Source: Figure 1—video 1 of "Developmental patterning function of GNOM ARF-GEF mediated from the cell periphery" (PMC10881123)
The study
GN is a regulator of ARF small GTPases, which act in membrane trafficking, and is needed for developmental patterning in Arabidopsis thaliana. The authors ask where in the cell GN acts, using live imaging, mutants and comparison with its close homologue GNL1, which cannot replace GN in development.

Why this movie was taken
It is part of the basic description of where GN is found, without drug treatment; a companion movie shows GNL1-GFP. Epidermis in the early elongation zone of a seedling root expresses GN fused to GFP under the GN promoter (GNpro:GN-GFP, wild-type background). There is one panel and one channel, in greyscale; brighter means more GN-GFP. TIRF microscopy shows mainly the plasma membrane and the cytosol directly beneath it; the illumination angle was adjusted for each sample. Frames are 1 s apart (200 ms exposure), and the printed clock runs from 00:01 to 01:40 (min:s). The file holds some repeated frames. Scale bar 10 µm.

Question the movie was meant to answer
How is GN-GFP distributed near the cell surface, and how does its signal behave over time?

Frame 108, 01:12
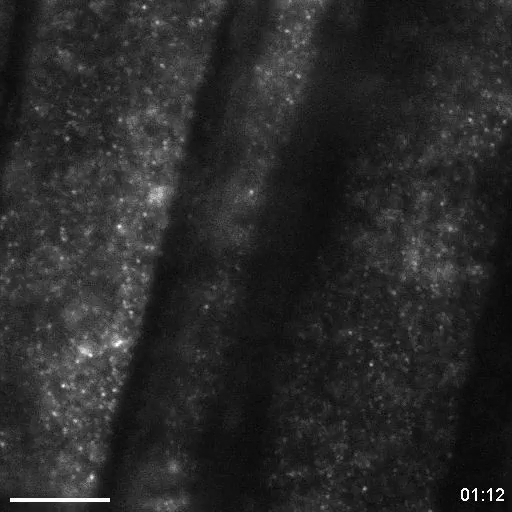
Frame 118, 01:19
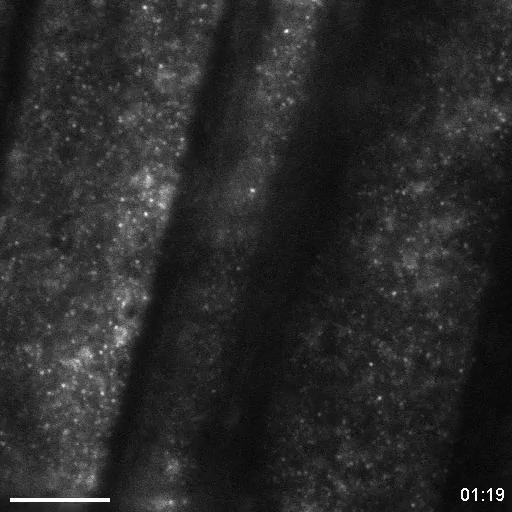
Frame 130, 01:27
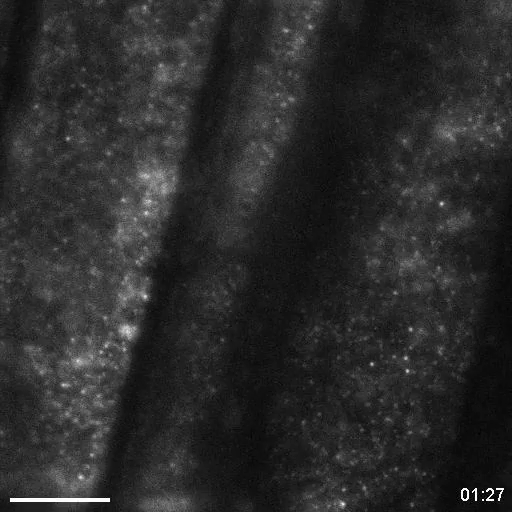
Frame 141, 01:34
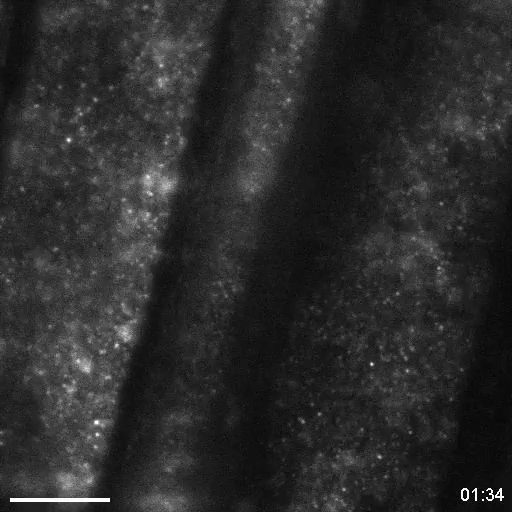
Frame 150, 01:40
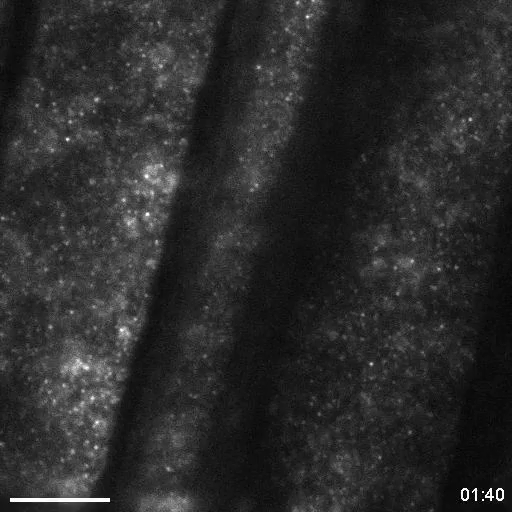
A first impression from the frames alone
A row of stationary GN puncta links two endomembrane bodies. Seen: GN-rich bodies and puncta already lie on an oblique course at 01:11-01:17. A row is clear at 01:19-01:24, is regained after the focus loss at 01:30-01:31 and is present as a chain at 01:35-01:39, always between the same two bodies. Puncta in it hold position and no body is seen travelling along it. Inference: surface sites may be ordered by a cortical filament, an ER or plasma-membrane contact, or a cytoplasmic strand that also holds the two bodies. GN sites strung between bodies could mark a tethered trafficking corridor. Chance alignment in a dense field remains possible.

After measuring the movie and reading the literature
A brief line of GNOM signal joins two bodies
In one root cell, for about ten seconds, a line of GNOM signal lies between two bright bodies; it mixes old fixed surface spots with a short-lived smear, its alignment is only borderline against chance, and nothing shows that it is a tether or a traffic route.

This is one row in one cell, in one channel. No marker identifies the bodies or anything under the dots, so the cause is untested.

The row is there, but more briefly than stated. It is clear at about 01:20-01:26, partly returns at 01:30-01:33, and is about 7 µm long. One frame in three is a repeat, leaving 100 real seconds, and drift is about a pixel at most.

Two kinds of signal make it. Some are old surface sites: 3 of 10 peaks were occupied nearly throughout the first 40 s, 3 about half the time, and 4 seldom. The wall body then lay elsewhere. It moved about 5 µm along the wall between 00:56 and 01:20 before resting at the row's end. The oldest sites therefore precede the arrangement, and not every dot is stationary. The other kind is a passing smear. In 4 of 5 gaps between neighbouring dots the signal rose at 01:20-01:27 above its level at three other periods, by more than 95% of 304 control pairs; the fifth gap fell. The deeper clump looks stretched along the same course.

The alignment itself is borderline. Averaged over 8 s it beats jittered dots (P=0.010), but with correction for 11 windows P=0.06, and only this window stands out. The bridge alone is within the null range, and without three peaks it gives P=0.13. Two of those peaks are old sites, so that test does not isolate the clump. Only 1 of 15 single frames exceeds its nulls. All these tests are blunt: 2 of 15 planted rows were recovered. The other movies gave 0 of 3 clear rows, with the same weakness.

I favour superposition (about 60%): a short-lived elongated Golgi-like or cytoplasmic element over a course that holds several long-lived surface sites. Chance (about 20%) and one real linear structure (about 18%) remain open. A tethered corridor is not supported.

The source paper describes the stable dots and the moving Golgi bodies, not a row, in the figures and passages seen. The nearest opened papers are Golgi tails anchored at microtubules (PMC10656550) and ER exit sites on ER tubules (PMC7322076). What is left as new is a single brief co-occurrence. Marker lines, many cells and a line-up test fixed in advance would settle it.

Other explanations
(a) Chance line of dots beside two unrelated bodies, about 20%. For: corrected P=0.06 and bridge without three peaks P=0.13, bridge alone within null, 14 of 15 single frames not above null. Against: uncorrected P=0.010, gap fill in 4 of 5 gaps. (b) One real linear structure (filament-ordered sites, ER tubule, Golgi tail), about 18%. For: gap fill, continuity at t82-86, precedents. Against: old sites precede the line and the bodies, 1 case, no marker. A tethered trafficking corridor is a small subset (<3%): no body was seen to travel along it, and lack of movement is not evidence for a tether. (c) Drift, repeat, focus or compression artefact, <2%: drift <=1.1 px, repeats removed, row seen in several independent seconds.

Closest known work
PMC10881123 (opened in passages, source): same movie; stable GN dots and moving Golgi bodies reported, no row. PMC10656550 (opened in passages), nearest for a linear signal: Golgi membrane tails labelled by STL2 stretch to an anchor on cortical microtubules, 59% (42 of 71) followed by fission; differs in protein and marker support, and the Golgi marker SYP32 showed no such tails. PMC7322076 (opened in passages): VAEM of ER exit sites, about 90% of Golgi-free puncta on ER tubules and sheet rims, others beaded round Golgi; similar imaging, different protein. PMC5853478 and PMC5100027 (not opened, search openings only): ER-Golgi and ER-PM tethering. Six searches showed no paper on lined-up GN dots, which is not proof of absence. Left as new: one short-lived co-occurrence of GN dots and smear between two bodies.

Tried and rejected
Straight-chain search: too strict, missed the visible row, discarded. Claim that the line's excess depends on the stretched clump: withdrawn, as two of the three peaks removed are stable sites. Claim of better-than-chance alignment: not kept, corrected P=0.06. All row puncta stationary: rejected, 4 of 10 were mostly absent before. Row ordering the two bodies from the start: rejected, the wall body arrived at t56-80. Drift or repeats: rejected. Planted rows: 2 of 15 recovered, so the negative tests are weak.

